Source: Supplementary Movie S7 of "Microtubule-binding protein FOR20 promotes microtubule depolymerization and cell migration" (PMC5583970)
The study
FOR20 is a conserved centrosomal protein already linked to cilium formation and cell cycle progression. The authors use purified proteins and cultured cells to ask whether it has a role in microtubule dynamics.

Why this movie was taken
It is a cell-free assay testing GFP-tagged FOR20; a companion movie has no GFP-FOR20. Short microtubule seeds of porcine brain tubulin, stabilized with GMPCPP and labelled with TAMRA (red), are held on a cover glass by anti-TAMRA antibody. Free tubulin (12 µM, 10% Alexa 594-labelled), GTP and 1 µM GFP-FOR20 are present. Seeds and any tubulin added to them are both excited at 561 nm, so both belong to the red channel; green should be GFP-FOR20 (the caption does not name the green). Single-panel TIRF microscopy at about 35 °C, one image every 2.5 s. The printed clock (min:s) runs from 00:00 to 19:57. Scale bar 5 µm.

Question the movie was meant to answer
How do the microtubules behave over time with 1 µM GFP-FOR20 present, and where is the green signal relative to them?

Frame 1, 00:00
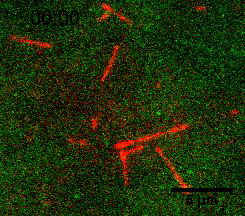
Stable microtubule seeds are sitting in a pool of free tubulin and GFP-FOR20, and any new lattice on them is still short. The GMPCPP seeds barely hydrolyse their nucleotide, so they persist as templates. GTP-tubulin from solution can add to both ends, faster at the plus end. In general, hydrolysis behind the growing tip leaves a GDP lattice held together by a GTP cap, and losing that cap triggers catastrophe and shrinkage back to the seed. The experiment asks whether 1 µM FOR20 alters this cycle by promoting or blocking growth, changing catastrophe or rescue, or binding lattice or tips.

About ten seeds or seed clusters lie scattered on the glass, from under 1 µM-scale dots to about 6 µm long. The longest has a left-facing end, a little under 1 µm long, that is thicker and brighter than its middle; this could be an overlapping seed or polymer added before imaging began. The label density of the seeds is not given, so brightness alone cannot separate seed from extension. GFP-FOR20 is diffuse, with no clear enrichment along seeds or at their ends, so any binding is weak or hidden by the background of free protein. Polarity cannot yet be assigned.

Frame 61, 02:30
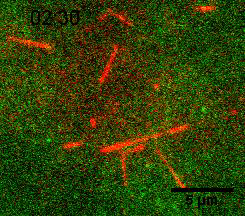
Tubulin is adding to several microtubules, and the first catastrophes follow. The left-facing end of the longest one advances steadily by about 1.1 µm in 2.5 min (roughly 0.4 µm/min), while its other end stays put. The short seed in the upper right lengthens by about 0.8 µm from 01:15 on, also from one end. Such asymmetry suggests plus-end growth, but polarity is unmarked. The new polymer is brighter than the seed lattice, so each extension can be followed as a bright terminal segment.

Both arms of the upper crossed pair grow until about 01:35, then lose their bright tips within seconds of each other, by 01:40 and 01:55, leaving the dimmer seeds in place. The slanting filament beside the longest one also extends at its lower end until about 01:35, then loses nearly 2 µm within about 15 s. Loss that eats inward from the tip and is many times faster than growth fits catastrophe after loss of the GTP cap. Several short seeds pivot, so they are loosely held.

GFP-FOR20 is not measurably brighter along the lattice than beside it, apart from a slight, borderline excess on the left seed, and no tip stands out.

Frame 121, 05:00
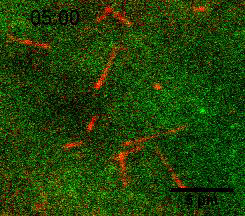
Microtubules are now cycling through growth and abrupt loss, so 1 µM GFP-FOR20 does not prevent dynamic instability here. Between 03:35 and 03:50 the upper-right microtubule drops from about 2 µm to under 1 µm, and the left one loses a tip extension of about 0.5 µm. The small central seed lengthens from a dot to about 1.1 µm by 03:45, then falls back to a dot by 04:15; both upper arms regrow and collapse again by about 04:25.

The longest microtubule advances until about 03:45, then loses about 2.5 µm in roughly 15 s (near 9 µm/min, some twenty times its growth rate). Its bright new segment is consumed from the tip inward, while the inner edge of that segment and the opposite end stay fixed, so this is catastrophe rather than a second filament sliding off. Shrinkage stops at the dimmer lattice, probably the GMPCPP seed. The filament above it has lengthened by about 0.6 µm at its lower end.

GFP-FOR20 remains diffuse, and its brightest lasting spot sits on bare glass away from any microtubule.

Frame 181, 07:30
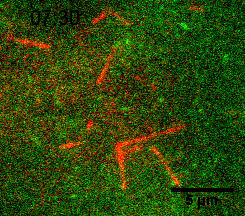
Polymer is still both added and lost, so dynamic instability continues with GFP-FOR20 present. The filament in the upper middle loses about 0.7 µm from its lower end between 05:05 and 05:25, reversing its earlier gain several times faster than it grew, then stays near 3 µm, as expected for a catastrophe that stops at stable seed. The left end of the longest microtubule extends about 0.6 µm by 06:55. The upper end of the descending filament closes a gap of about 0.6 µm to meet it by 06:15, so the bright junction probably reflects crossing tips rather than true fusion or bundling.

The small seed left of this junction fades to a dot, then reappears at a different angle. A GMPCPP seed should not shorten so readily, so it is probably loosely held and tilting in and out of the evanescent field. The central dot also fades and returns, but its length does not change and neighbouring microtubules dim with it, so excitation or focus has weakened there and no polymer need be lost.

GFP-FOR20 still marks no lattice or tip consistently; the spot persisting from 06:40 lies away from microtubules.

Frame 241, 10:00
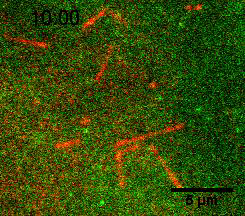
Growth and loss continue side by side on separate microtubules, so the ends still switch state independently with GFP-FOR20 present. The lower-left end of the uppermost microtubule advances fairly steadily, taking that arm from about 1.2 to 2.2 µm (roughly 0.4 µm/min). This resembles the rate seen earlier on the longest microtubule, and one-sided addition fits plus-end growth, though polarity remains unmarked.

The bright junction comes apart by 07:55, as the upper end of the descending filament withdraws by about 0.7 µm. Catastrophe down to a stable region could explain this, as could a shift of overlapping filaments. Either way, the contact was not a lasting fusion or bundle. The longest microtubule also pulls back slightly, then regains about 0.3 µm by 10:00, a change close to measurement noise. The upper-middle filament stays near 3 µm, probably now mostly stable seed.

GFP-FOR20 does not track the growing tip. Its brightest spot, at 07:55, lies away from microtubules and is gone by 08:20, as expected for a transient aggregate.

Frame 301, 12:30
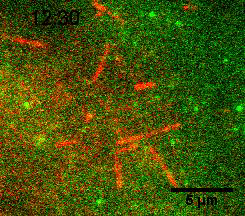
Growth and catastrophe are now both clear, on separate microtubules. The small central one elongates from a dot at 10:50 to about 1.7 µm by 12:30. Its right-facing end stays put while the other advances steadily at roughly 0.6 µm/min, as expected for one-sided, probably plus-end, addition. This repeats, on a larger scale, its shorter excursion before 04:00.

The growing lower-left arm of the uppermost microtubule slows near 2.4 µm, then shortens progressively from its tip between 11:40 and 12:30, losing about 1.5 µm and leaving a stub. At up to 2 µm/min this is faster than growth, fitting loss of the GTP cap, though slower than the collapse of the longest microtubule at 03:50. The filament crossing it extends past their junction toward the field edge, and the upper-middle one gains about 0.4 µm and loses it again by 12:00.

GFP-FOR20 forms more discrete spots on bare glass, probably adsorbed protein or aggregates. None marks the growing central tip or the shrinking arm.

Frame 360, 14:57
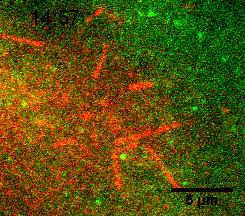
Tubulin ends keep exchanging growth for loss with GFP-FOR20 present. The longest microtubule pushes its leftward-facing end about 0.8 µm past its neighbour between 13:05 and 14:20 (about 0.7 µm/min), then loses all of it by 14:40. Retreat several times faster than advance fits catastrophe. The small central microtubule reaches about 2.2 µm at 13:20, slips to 1.7 µm by 14:07 and regains about 2 µm. These changes occur mainly at its left-facing end, consistent with brief pauses and reversals at one dynamic tip.

The uppermost pair shows both phases at once. The arm that had grown toward the field edge collapses by more than half a micrometre around 13:00. The lower-left arm regrows from its stub by about 1 µm between 12:40 and 14:50, roughly 0.5 µm/min, a rate like that of the other growing tips, so renewed polymerization explains it.

GFP-FOR20 still outlines no lattice or tip; a bright spot that appears about 14:45 lies beside the descending filament and probably landed there as an aggregate.

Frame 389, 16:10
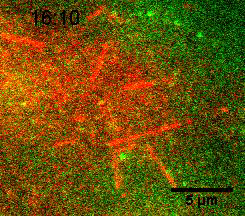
Growth and catastrophe still occur side by side. The lower-left arm of the uppermost pair shortens by about 1 µm between 14:50 and 15:20, several times faster than it grew, then regains about 0.4 µm by 16:10. The longest microtubule meanwhile regrows its leftward-facing end by about 0.6 µm, steadily from 15:00 at roughly 0.5 µm/min, close to its rate early in the movie. The small central microtubule gains about 0.4 µm from its left-facing end by 15:22, then stays near 2.5 µm or slightly above, as expected for a tip that adds and then pauses. The other filaments change too little to interpret, partly because the tubulin background has risen and lowers their contrast.

The short filament running alongside the longest one's left end has been there since the first frame and does not move, so the regrowing tip can be read separately from it.

GFP-FOR20 still outlines no growing tip or lattice. The spot beside the descending filament stays fixed. On bare glass some spots appear and disappear within tens of seconds while others stay put for minutes, probably aggregates landing and either leaving or sticking.

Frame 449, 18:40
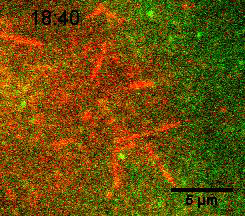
Catastrophe and regrowth now alternate on one microtubule, so GFP-FOR20 still permits dynamic instability. The left-facing end of the small central microtubule drops it from about 2.5 to 1.9 µm between 16:10 and 16:35, regrows it to about 2.5 µm by 17:50, then shortens it again to about 2 µm. Its right-facing end holds still, which argues against pivoting. Loss faster than gain fits a GTP cap that is lost and rebuilt, probably at a plus end, with the stable seed limiting retreat.

The longest microtubule loses about 0.7 µm of its left tip between 16:20 and 16:40, after which it does not clearly regrow; catastrophe back to the same stable lattice as before explains this. The lower-left arm of the uppermost pair lengthens to 17:30, then loses close to 1 µm by about 18:10. Each of these tips therefore returns to nearly the same base after every excursion, as expected for seeds that keep their template while the added polymer is lost.

GFP-FOR20 marks neither the central nor the longest tip. Two spots on bare glass persist throughout alongside the fixed one, so some aggregates stay adsorbed.

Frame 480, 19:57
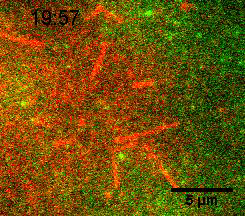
Net assembly has stalled: additions and losses at the tips now roughly cancel, and no microtubule clearly grows or collapses. The small central one holds near 2 µm until 19:45, and its left-facing end then pulls back by about 0.2-0.3 µm, close to noise. The longest stays near 5 µm and the upper-middle one near 3 µm. These stubs probably consist mostly of GMPCPP-stabilized seed.

Over 20 minutes no microtubule has kept a long extension: most runs added 0.5-1.5 µm at 0.4-0.7 µm/min before catastrophe. In the companion movie without GFP-FOR20, tips also grow and collapse, but runs often last 3-4 min or more, reach 2-4 µm and advance at about 0.5-0.9 µm/min. GFP-FOR20 therefore permits dynamic instability but probably limits it, by somewhat slower growth and earlier catastrophe, though one field per condition cannot separate these. How FOR20 would do so, through free tubulin, lattice or tip, is not shown.

GFP-FOR20 still enriches measurably on neither lattice nor tips; its lasting spots lie beside microtubules or on bare glass. Free protein probably masks binding, because at 150 nM in another movie of the series its signal follows the microtubules.

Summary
GTP-tubulin adds to GMPCPP-stabilized seeds, and losing a growing tip's GTP cap can return it to the seed. With 1 µM GFP-FOR20 present, microtubule ends repeatedly added short extensions, mostly 0.5-1.5 µm at 0.4-0.7 µm/min, and lost them again. The longest microtubule grew steadily to 03:45, then lost about 2.5 µm in roughly 15 s, its bright new segment consumed from the tip inward; it repeated smaller cycles ending at 14:40 and 16:40, each time back to the same base. The upper crossed pair and the upper-right and upper-middle filaments cycled in the same way. The small central microtubule made a brief excursion before 04:15, then grew from 10:50 to about 2.5 µm by 16:10 and afterwards shortened, regrew and shortened, ending near 1.7-2 µm. One short seed merely pivoted. By 19:57 the longest microtubule measured about 5 µm, against 6 µm at the start, and the upper-middle one stayed near 3 µm. GFP-FOR20 remained mostly diffuse, with spots on the glass becoming commoner.

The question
Microtubules still grow and shorten with 1 µM GFP-FOR20 (03:50, 12:30, 14:40, 16:35), but none keeps a long extension. The companion movie without GFP-FOR20 shows longer runs, often 2-4 µm at 0.5-0.9 µm/min, ending in equally abrupt catastrophes. Two further movies with untagged protein agree: with similar seed coverage, new polymer covers roughly 3-7 times less area with 1 µM FOR20 than without. Together these support FOR20 limiting microtubule assembly, with slightly slower growth and earlier catastrophe both likely contributors; one field per condition cannot apportion them. Here the green signal is diffuse plus discrete spots, mostly on bare glass (12:30), one beside the descending filament from 14:45 on. It is not measurably brighter on lattice than beside it, and it tracks no tip. This does not show lack of binding: at 150 nM GFP-FOR20, with less free protein, the green signal follows the microtubules.

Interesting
1. The central microtubule made one short excursion before 04:15, stayed a dot until 10:50, then became one of the most dynamic. Other seeds cycled early, so elongation from this short seed may simply start rarely. I am fairly sure of the delay, unsure of its cause. Differently coloured seeds and tubulin, with kymographs of many seeds with and without FOR20, would tell.

2. GFP-FOR20 spots increase several-fold; many stay fixed for minutes and none clearly starts a filament. Spots away from filaments carry slightly more tubulin signal than random glass, which could be tubulin caught by FOR20 aggregates or optical bleed-through. Confidence is moderate for the spots, low for the mechanism. Centrifuging the protein beforehand, a GFP-only control and brightness counting would test it.

3. Tubulin haze rises strongly, mainly on one side, by 16:10. It also rises several-fold in the companion without GFP-FOR20, so FOR20 is not needed; tubulin adsorbing to the glass, or changing focus or illumination, is likelier. Confidence is moderate that FOR20 is not required, low for why it is one-sided here. Washing out free tubulin would show how much has stuck.

